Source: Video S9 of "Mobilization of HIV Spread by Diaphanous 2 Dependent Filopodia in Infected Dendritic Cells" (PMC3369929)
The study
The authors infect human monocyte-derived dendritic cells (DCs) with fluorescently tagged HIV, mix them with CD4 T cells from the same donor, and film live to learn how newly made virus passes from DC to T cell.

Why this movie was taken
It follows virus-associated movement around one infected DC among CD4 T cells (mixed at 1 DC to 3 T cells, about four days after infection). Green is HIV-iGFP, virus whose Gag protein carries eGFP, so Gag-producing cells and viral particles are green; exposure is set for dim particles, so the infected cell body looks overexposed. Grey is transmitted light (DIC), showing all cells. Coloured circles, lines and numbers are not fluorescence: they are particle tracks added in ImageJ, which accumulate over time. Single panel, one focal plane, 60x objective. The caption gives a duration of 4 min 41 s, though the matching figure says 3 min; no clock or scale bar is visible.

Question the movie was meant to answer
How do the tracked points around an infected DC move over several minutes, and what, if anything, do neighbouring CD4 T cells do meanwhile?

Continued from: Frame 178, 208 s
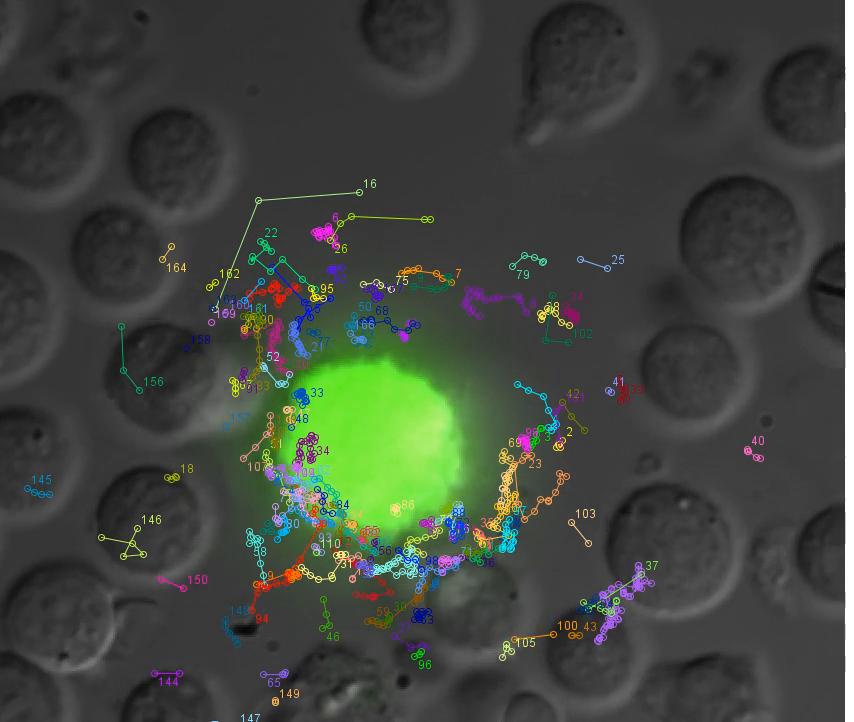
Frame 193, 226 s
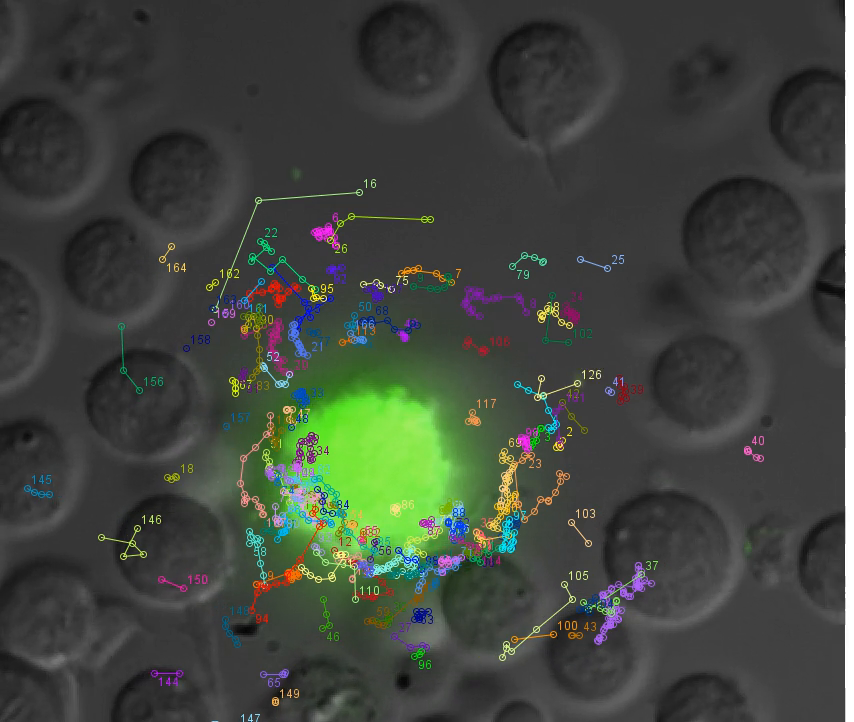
The DC body sinks by about another quarter of a T-cell diameter, mostly before 213 s, then pauses, and its in-focus profile is smaller than before, so it is also shifting vertically. Its upper and right margins become knobbly with short Gag-positive bumps, which could be cortical protrusions or surface virus coming into focus. The blurred T cell on its left flank continues down with it into the gap between the two nearest left-hand T cells. Point 107 follows the left flank beside that cell and by 216 s curls back toward the DC, better explained by a sweeping process or by the moving T cell than by free release. Points 106 and 117 jitter in place, whereas 105 and 126 make long steps, perhaps as free particles or mislinks.

The T cell beneath the DC sharpens and loses its pale patch as the blurred lower T cell moves off its near side and lies next to it. The left-hand T cells shift downward, the lower one approaching the DC, still without a clear synapse. Far above, the T cell's cone redraws into a fine strand that swings behind its moving body, so its tail had not simply retracted. Dim Gag specks lie far from the DC, including beside a blurred cell at the right; whether they are bound is unclear.

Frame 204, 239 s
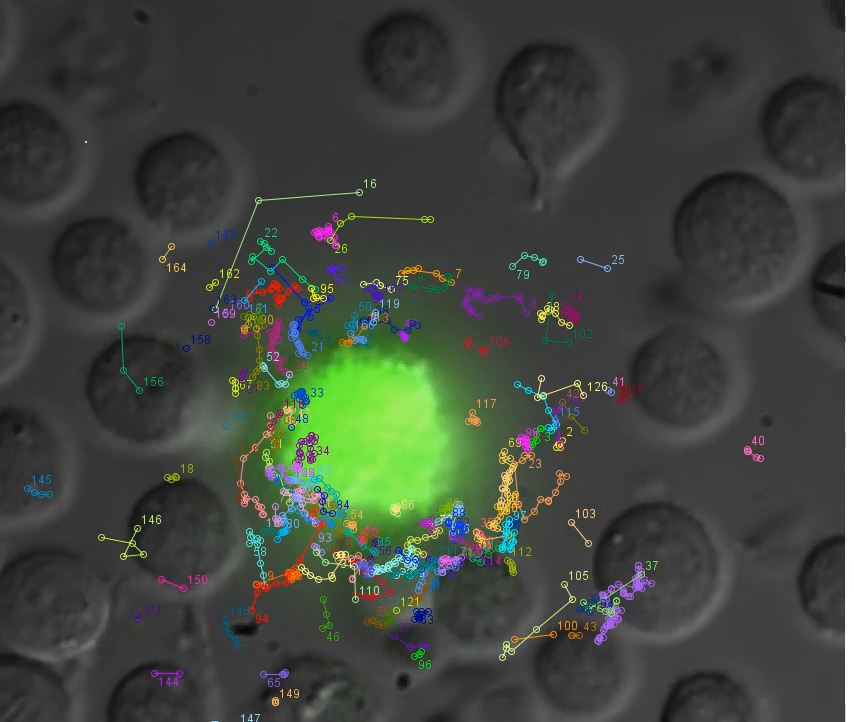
The DC body reverses once more: it hovers until about 233 s, then rises by about a third of a T-cell diameter, retaining its knobbly margin. Such a short lag and quick shift suggest changing adhesion or tension rather than directed crawling. Its lower edge withdraws to 86's old territory; that track ended long before, so it does not show whether virus followed. New points 119 above the DC and 121 below it add to the halo. Point 112 makes a short run at the edge of the T cell underneath, which stays sharp and shows no definite Gag.

Both nearby left-hand T cells move upward, and the pale body between them and the DC rises too. This is the blurred upper-left T cell, which went down the flank as the DC sank and now turns back up with it; that shared timing favours a physical link to the DC. The lower T cell remains blurred beneath the DC. Right-hand T cells drift inward without forming a clear synapse.

Far above, the T cell's strand thickens, briefly grows ragged spikes, and becomes a broad taper as the body moves toward its tip. That weakens my trailing-tail reading: the strand could be an anchored protrusion pulling the body along.

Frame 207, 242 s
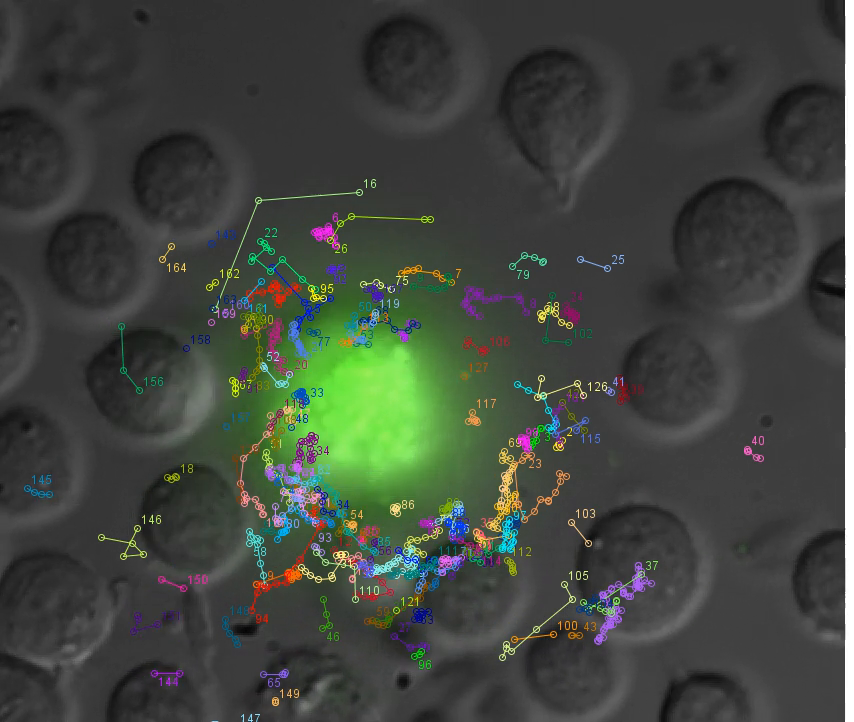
The DC body keeps rising, by another third of a T-cell diameter in only about 3 s, and it also moves further out of the focal plane. By 241 s its knobbly margin has softened, its sharp profile has narrowed and the Gag haze around it has spread, while several T cells stay crisp. The whole focus has therefore probably not drifted; the DC is tipping or shifting vertically, and its bumps need not have retracted. So fast a displacement of the whole body fits release of an adhesion or a sudden pull better than crawling. Point 115 steps outward toward the right-hand T cell, and 127 appears above the DC's right flank.

The lower-left T cell moves toward the DC, and the pale body beside the left-hand T cell now hugs it as a crescent, probably the blurred upper-left T cell overlapping its edge. The blurred lower T cell stays beneath the DC beside the sharp one. No clear synapse or Gag transfer appears.

Far above, the T cell's tip swings sideways by about a quarter of a cell diameter while its body barely moves, which argues against my suggestion of an anchored protrusion pulling the body.

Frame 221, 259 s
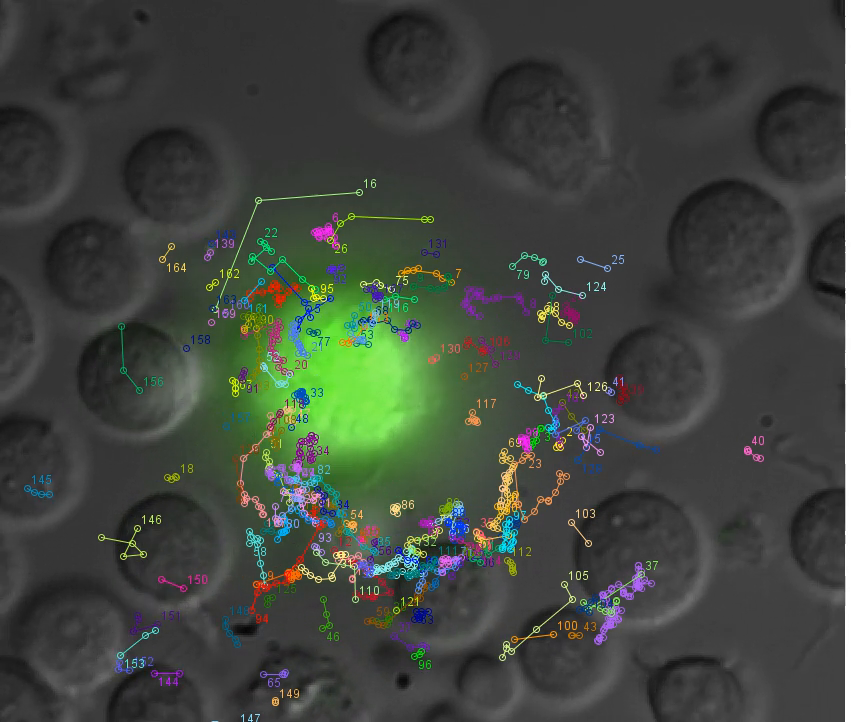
The DC body swings toward the left-hand T cells until about 247 s and, after 253 s, rises again, by about a third of a T-cell diameter in all. Its outline also broadens and blurs, so some of the apparent spread is probably vertical movement. Old marks such as 86 and 117 remain where they were, but tracks stay drawn after a particle is lost, so they do not show virus holding its place. New point 123 jitters near 115, while a neighbouring track makes long steps outward to just below the right-hand T cell, perhaps released virus, a sweeping process or a mislink.

The in-focus T cells do not close on the approaching DC: the left-hand one edges away as the pale crescent beside it fades, and the lower-left one withdraws further. The blurred lower T cell behaves differently. It leaves the side of the sharp T cell beneath the DC and moves upward after the rising body, as a T cell attached to the DC would. No clear synapse or Gag transfer appears.

Far above, the T cell draws in its tip, puts out short spikes and a brief strand elsewhere, then ends with a ragged edge. This repeated remodelling suggests active protrusion, not just one stuck tail.

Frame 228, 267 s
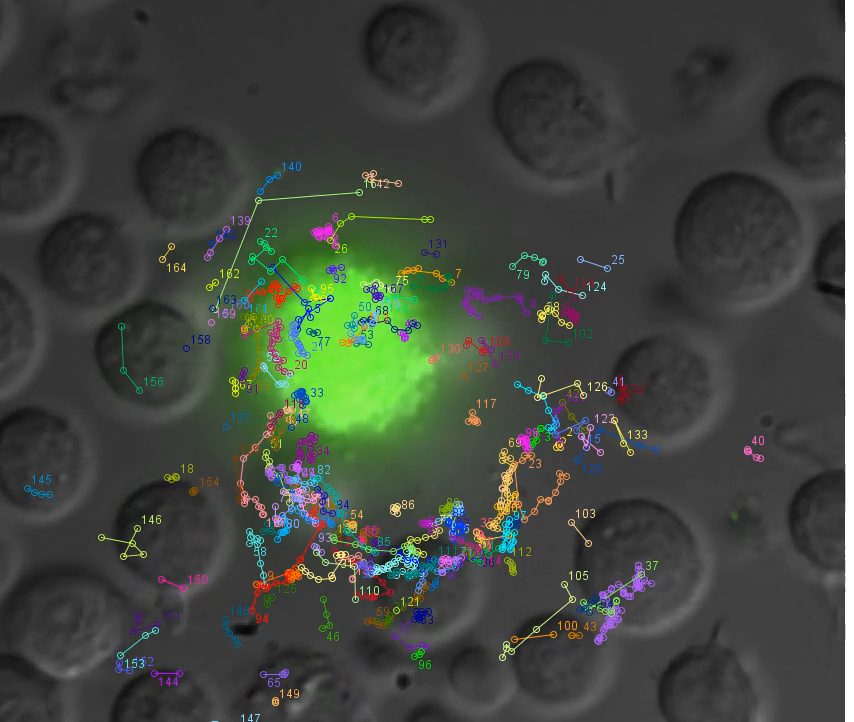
The DC tips back toward the focal plane as its body rises by about another third of a T-cell diameter: from about 261 s its blurred margin sharpens again into short, Gag-positive bumps, strongest below and to the right by 267 s. Their return supports my view that they had only left focus, so they are probably lasting surface folds or clustered virus.

Two blurred T cells follow it. The one below the DC climbs after its lower edge, and the one on its left flank moves sharply up past the left-hand T cell. T cells farther off shift much less, so a link to the DC, such as tethering by its processes, is a likelier cause than general flow alone. A rounded pale body is also visible again at the DC's right flank.

Above the DC, 139 and 140 run upward and outward on the side toward which the left-flank T cell is moving, while 142 makes one long step and then jitters. Point 133 shuttles at the right-hand T cell's lower edge, without showing binding.

The left-hand T cell moves up and toward the DC, and several other cells shift rightward, so gentle flow may contribute. Far above, the T cell's strand swings downward, and a lower-right T cell raises a thin spike, again suggesting active remodelling. No clear synapse or Gag transfer appears.

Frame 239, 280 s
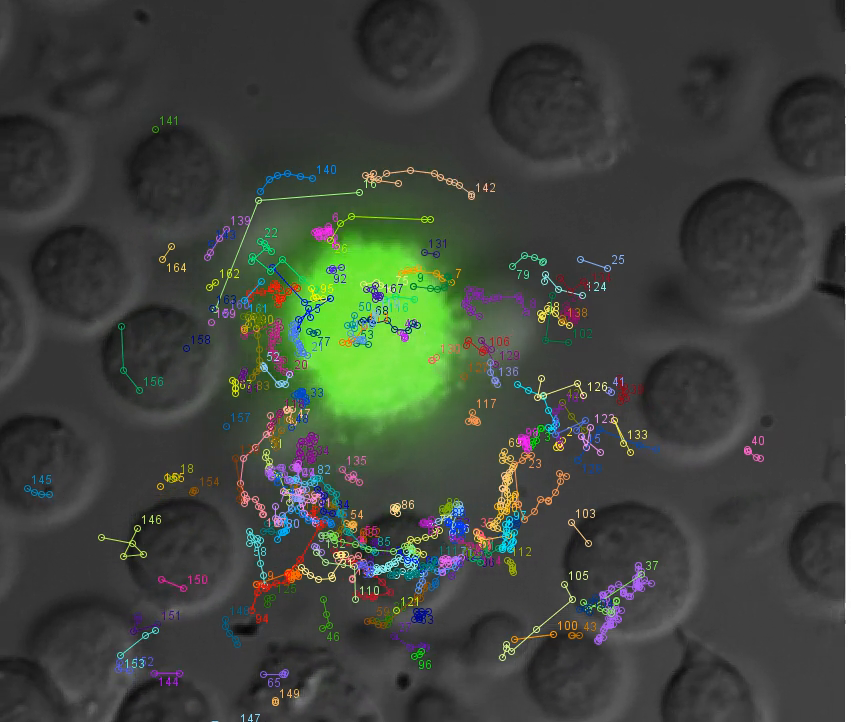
The DC moves up and to the right by about a third of a T-cell diameter and sharpens, ringed by short Gag-positive bumps, which fits lasting surface folds or clustered virus. Its blurred companions move with it: the left-flank T cell goes on to the DC's upper-left side, and the one from below reaches its lower-left flank. The pale material at its right flank is now a rounded blur, most like another out-of-focus cell, and it keeps its place on the DC whether that side leads or trails. The DC therefore seems to carry a small cluster of T cells.

Point 142 runs steadily in an arc above the DC for about a T-cell diameter, and 140 takes a similar curved path. Such smooth travel suggests virus on a sweeping process, on a moving cell surface or in local flow more than free diffusion; neighbours drift in differing directions, so flow is not uniform. Points 135 and 136 stay local.

The right-hand T cell moves away. Far above, the T cell's strand becomes a ragged veil, and the lower-right spike thickens into a cone. T cells thus remain active, but I have seen no resolved synapse or definite Gag transfer.

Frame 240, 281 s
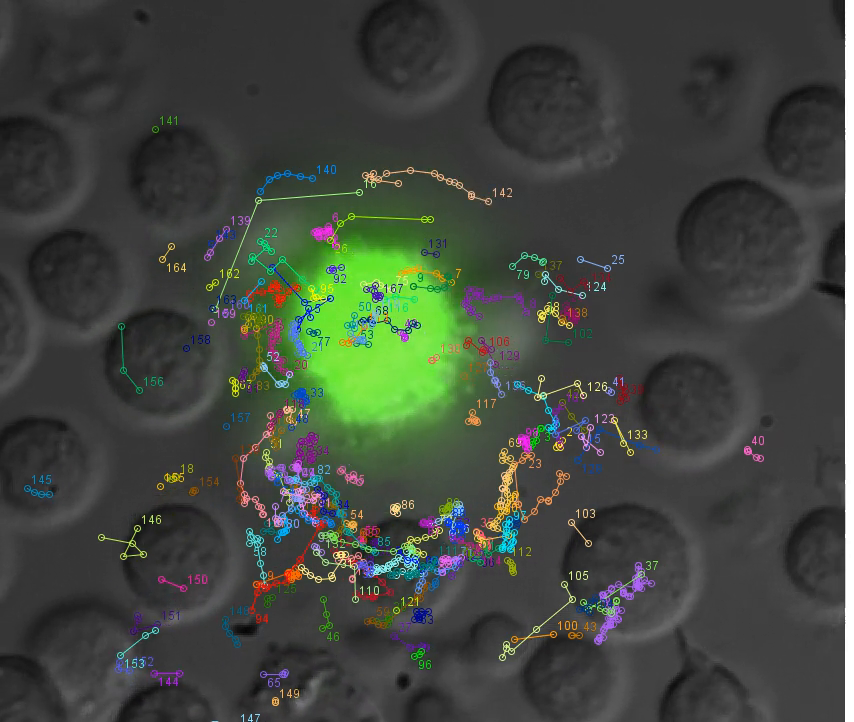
The DC barely changes in this last second: its body stays in focus with its bumpy, Gag-positive margin, and no new contact forms in this plane. Point 142 takes one more step along its outward, downward arc, continuing the smooth travel that fits a sweeping process or local flow. Point 136, which I called local, takes another step down the DC's right flank, so it may be drifting slowly rather than held. The right-hand T cell shifts slightly upward, against the direction of both points, so it is not carrying them.

Over the whole movie, most tracked virus stays in a halo within about one cell diameter of the DC, jittering or shuttling, with occasional runs and leaps. Other work describes newly formed virions being incorporated into long, Diaph2-dependent filopodia on productively infected DCs [PMC4652184]. Such processes probably explain much of this pattern; thin straight strands appear briefly at 129–131 s and near 160 s, but virus is not seen on them. The DC rocks and ends about a T-cell diameter from its start. Three T cells stay close to it, passing in and out of focus and shifting about two cell diameters, while farther T cells stay nearly in place, which fits tethering to the DC. Other T cells approach, withdraw and remodel. No resolved synapse or definite Gag transfer is seen.

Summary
The dendritic cell (DC) is strongly Gag-iGFP-positive, probably because it is making HIV. Gag normally assembles at membranes and buds; other work places newly formed virions in long, Diaph2-dependent filopodia on productively infected DCs [PMC4652184]. Here, tracked points build a halo mostly within about one cell diameter of the DC. From 22 s many jitter in small territories, more confined than free virions should be, so tethering to flexible processes is probable. Others run or leap: 16 by 51 s, 107 curling back by 216 s and 142 arcing from about 273 s. The DC rocks from the start in steps of a fifth to a third of a T-cell diameter, moving toward the left-hand T cells by 135 s, away from them by 178 s and back by 226 s. It then rises quickly, tipping out of focus near 242 s and returning by 280 s, and ends about a T-cell diameter from its start. Three T cells stay beside it, blurring in and out of focus, and travel around or with it; others approach, withdraw and remodel. No resolved synapse appears.

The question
The movie answers it largely for motion, but not for transfer. Points show confined jitter (6, 33, 49), two-way shuttling, directed runs (78 near 162 s, 142 near 280 s) and occasional long steps that could be free virions or mislinks. Most movement stays local, but accumulated tracks exaggerate the number present at once, and a finished track cannot show that virus stayed put. T cells next to the DC behave differently from those farther away. The lower, upper-left and right-hand neighbours each shift about two cell diameters, while T cells farther off stay within about half of one. Two of the three rise after the DC at 248–280 s. This fits physical tethering, which the authors' caption for the same recording (Video S10) also reports. Thin strands appear briefly, from DC to right-hand T cell at 129–131 s and into open space near 160 s, but no Gag spot is seen on them. No frame shows definite Gag transfer.

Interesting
1. The blurred T cells beside the DC move with it (205–280 s): one slides down its left flank as it sinks and climbs again as it rises, and another follows from below. Tethers are the likely cause, and I am moderately confident, since crowding or local flow could also carry them. Membrane and actin labels in fast 3D imaging, with Diaph2 knockdown or uninfected DCs as controls, would test this.

2. A T cell far above the DC repeatedly extends, swings and reshapes a tip (198–281 s). This suggests active protrusion without DC contact, perhaps by an activated cell. Remodelling is clear, but its cause is unknown. T-cell and activation markers, and cultures without DCs or with uninfected DCs, would show whether infection matters.

3. A rough, granular cell below the DC carries faint speckled signal at 0 s, also hinted at 126 s. It could be another DC holding captured virus, a dying cell or autofluorescence. My confidence is low. DC and viability markers, unlabelled-virus controls, and reverse-transcriptase or entry inhibitors would help separate these.

